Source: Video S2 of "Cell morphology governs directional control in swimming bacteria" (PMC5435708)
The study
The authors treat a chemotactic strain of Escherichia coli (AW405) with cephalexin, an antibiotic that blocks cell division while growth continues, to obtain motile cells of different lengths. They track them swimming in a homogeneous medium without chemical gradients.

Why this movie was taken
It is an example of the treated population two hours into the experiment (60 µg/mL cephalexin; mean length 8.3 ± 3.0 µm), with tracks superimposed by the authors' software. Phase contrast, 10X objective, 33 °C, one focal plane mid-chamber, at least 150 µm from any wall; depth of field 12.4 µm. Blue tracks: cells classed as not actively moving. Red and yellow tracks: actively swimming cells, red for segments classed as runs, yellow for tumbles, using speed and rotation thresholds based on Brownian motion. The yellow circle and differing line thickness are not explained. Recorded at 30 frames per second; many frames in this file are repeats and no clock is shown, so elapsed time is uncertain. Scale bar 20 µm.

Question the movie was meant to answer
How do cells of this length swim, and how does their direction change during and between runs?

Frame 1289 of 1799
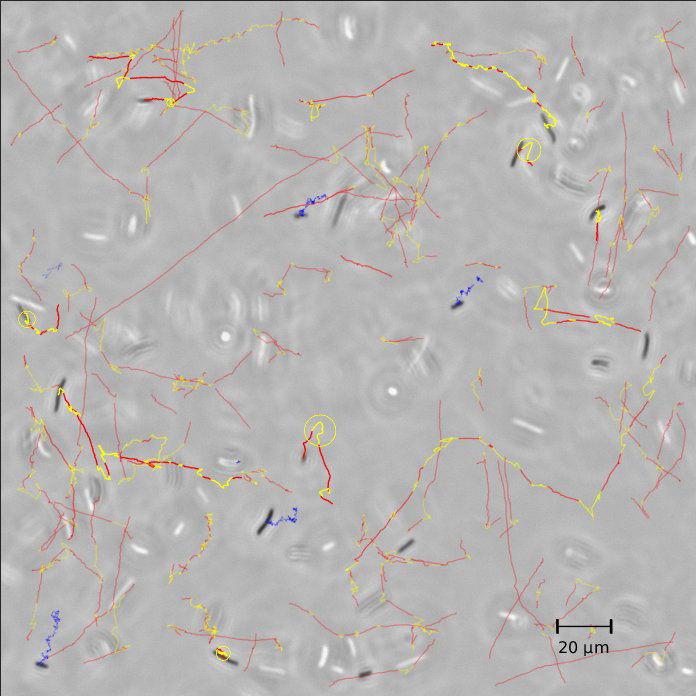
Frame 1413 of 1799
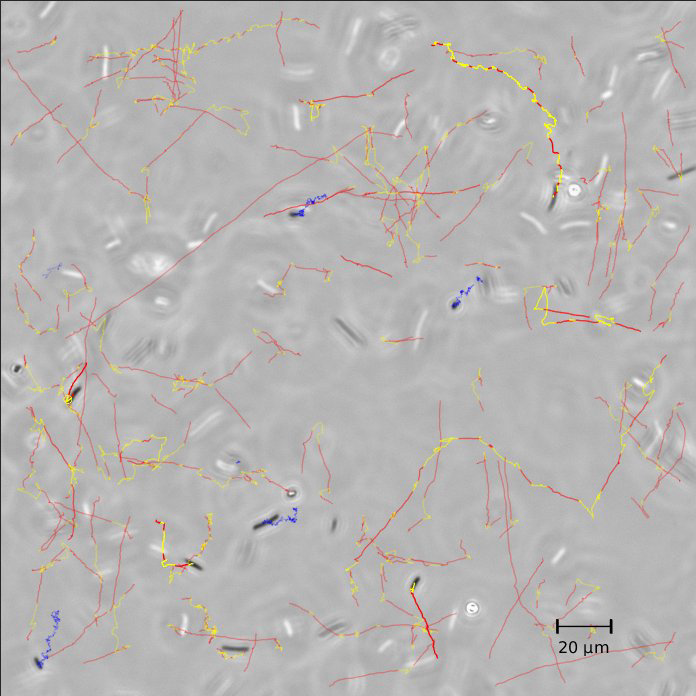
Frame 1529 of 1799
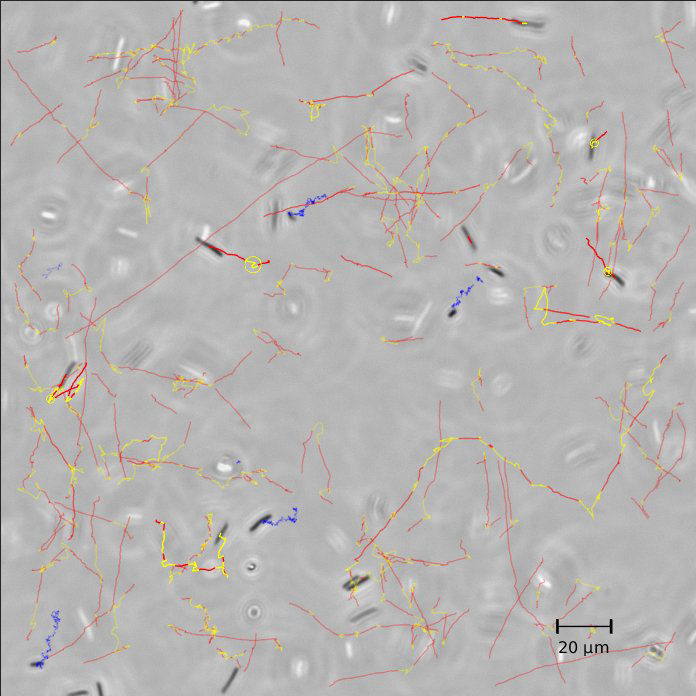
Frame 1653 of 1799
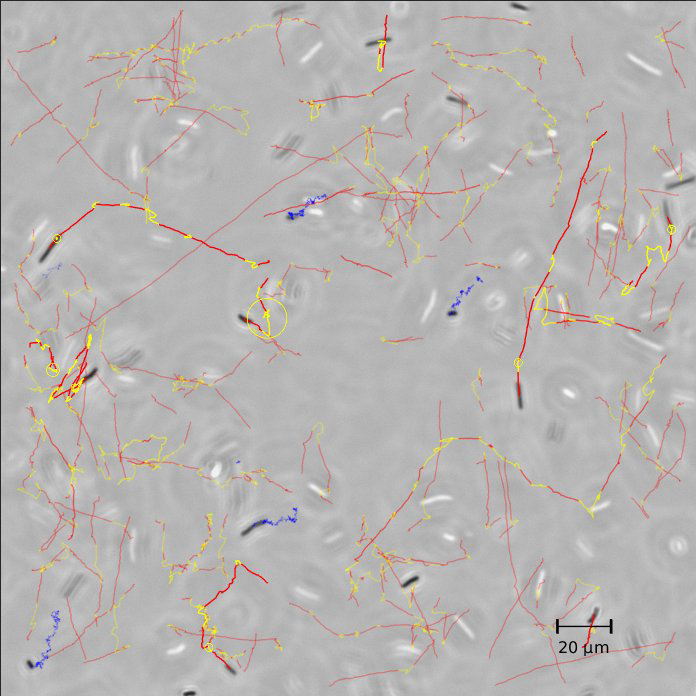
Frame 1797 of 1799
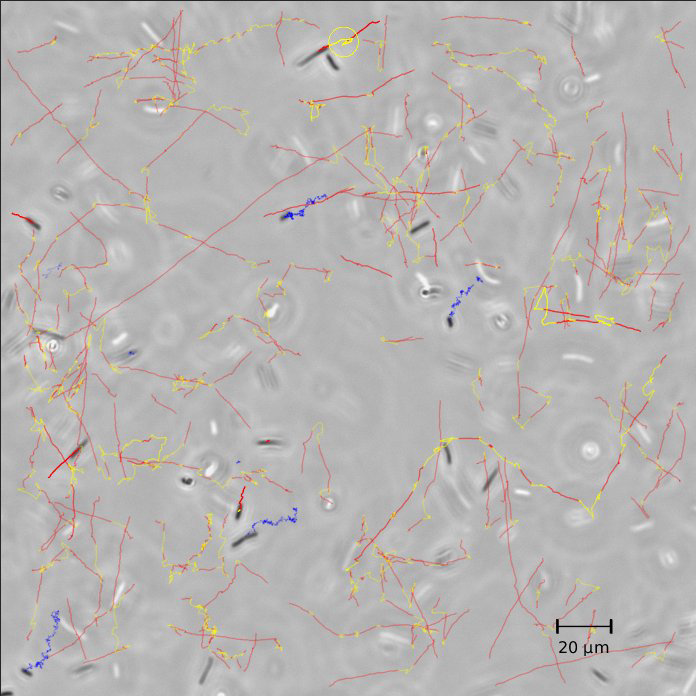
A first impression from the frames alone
One filament shuttles repeatedly along one oblique line, and its strokes get longer. Seen: after running obliquely downward the cell goes back and forth several times with its body still on nearly the same axis. Its range is about 15 µm up to frame 1529 and about 27 µm by frame 1653, leaving a stack of nearly parallel strokes. Established: E. coli normally run and tumble, whereas regular back-and-forth swimming is typical of some polarly flagellated bacteria. Inference: flagella pushing toward opposite poles may take turns prevailing, with high rotational drag keeping the axis fixed, so filamentation could turn run-and-tumble into run-reverse. Alternation within a single cell makes this stronger than isolated near-reversals.

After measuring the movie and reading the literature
A long bacterium that reverses instead of turning
One drug-lengthened E. coli cell reversed direction seven times along nearly the same line with no visible turn of its body, which is the run-and-stop/reverse swimming that the source paper itself reports for long cells.

What did not hold comes first. The strokes of this cell do not get steadily longer, and how its flagella produce the reversals cannot be tested, because no flagella are visible. What did hold is ordinary for this paper.

Normal E. coli swim in runs separated by tumbles that point the cell in a new direction. The first reader saw one lengthened cell shuttle along an oblique line instead. Enlarged frames show one continuous dark rod, about 11 µm long, from frame 1369 to 1654. Automatic tracking failed under the coloured overlay, so I read both ends by hand in 43 frames. In this one cell I count eight strokes and seven reversals, with the body angle between 32 and 71°. Stroke lengths were 11.7, 9.3, 14.5, 5.1, 5.4, 28.7, 21.3 and 8.2 µm. The range grew from 13.6 to 28.7 µm because of one long stroke.

Two tests could have overturned this. A turn end over end through depth should show the rod end-on: at none of the seven reversals does it, at every-third-frame sampling. The ends are unmarked, so this is strong but not absolute. The cell does pitch, and at about 1663 it goes end-on and its track ends. A swap between two cells is not seen either. Because strokes were cut at reversals, their alternation is not a finding in itself; at least two pauses were followed by travel in the same direction.

In Video S3, one of two candidates shuttles along its axis and the other is two cells. Control cells also retrace paths, among wide turns, but their axis cannot be read. So retracing alone does not separate long from short cells in my checks; the paper's population statistics do.

The explanation is the paper's. Its abstract states the change from run-and-tumble to run-and-stop/reverse; its results attribute 'back-and-forth movement' to drag plus the ability to run with either pole forward; its discussion adds bundling at the alternate pole. Fig. 1d plots the reversal lobe for 10 µm cells, and Fig. S2c shows a 19 µm cell going down and back. Bundles moving between ends have been seen with stained flagella in jammed, non-filamentous E. coli (PMC7326100). The reader's version, opposed flagella taking turns, is neither shown nor excluded.

Verdict: the reversals are real, the lengthening trend is not, the mechanism is untested here, and the phenomenon is already in the source paper.

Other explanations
1) Body flips through depth between strokes. For: the cell pitches and goes end-on at about 1663; the poles cannot be told apart. Against: no end-on view at any of 7 reversals at every-third-frame sampling. Likelihood 0.04. The paper says its own method does not discriminate flips from reversals. 2) Two cells joined in one track. For: a similar-looking pair in S3 was two cells. Against: one rod followed continuously, 1369-1654. Likelihood 0.02. 3) Two standing opposed bundles taking turns (the reader's version). Not excluded: flagella lie along the cell, and the fit in Fig. S1a gives about 7 for 11 µm. Untestable without dye; likelihood 0.3. 4) The same bundle reversing its rotation, as in polar species, or ATCC10798 with curly flagella. Nothing here favours it; likelihood 0.1. 5) Passive drift or Brownian motion. Against: strokes of 5-29 µm in alternating directions at 6-18 µm/s; likelihood under 0.01. Rivals 3 and 4 are alternatives to the re-bundling mechanism (0.6), not to the reversals.

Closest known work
PMC5435708 (source, opened) is nearest: same organism, drug, movie, pattern and explanation. Left over: only a stroke-by-stroke account of one cell. PMC7326100 (opened, passages): stained flagella of E. coli move from one end of the body to the other and re-bundle, reversing the cell without motor switching; differs in using jammed delta-cheY cells, in swarms or thin water layers, not filaments. PMC7522084 (opened, passages): ATCC10798 swims forward and backward with 150° mean turns; differs in cause (flagella that stay curly). PMC7940165 (search abstract only, not opened): simulated bundles in elongated peritrichous cells. The source's ref. 21 (Maki et al.), cited for back-and-forth movement, was not returned by the search.

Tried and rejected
Automatic tracking: locked onto the overlay, lost most frames, failed where overlay hid the body; none of those numbers are used. 'Strokes get longer' as a trend: rejected. S3 candidate at x 100-260, y 140-300: rejected, two cells. My earlier statement that the cell 'reversed at every counted stroke' is withdrawn: strokes were cut at reversals, so it was circular, and at least two pauses were followed by travel in the same direction. Not done: population reversal rate, stroke frequency against length, flagellar labelling.

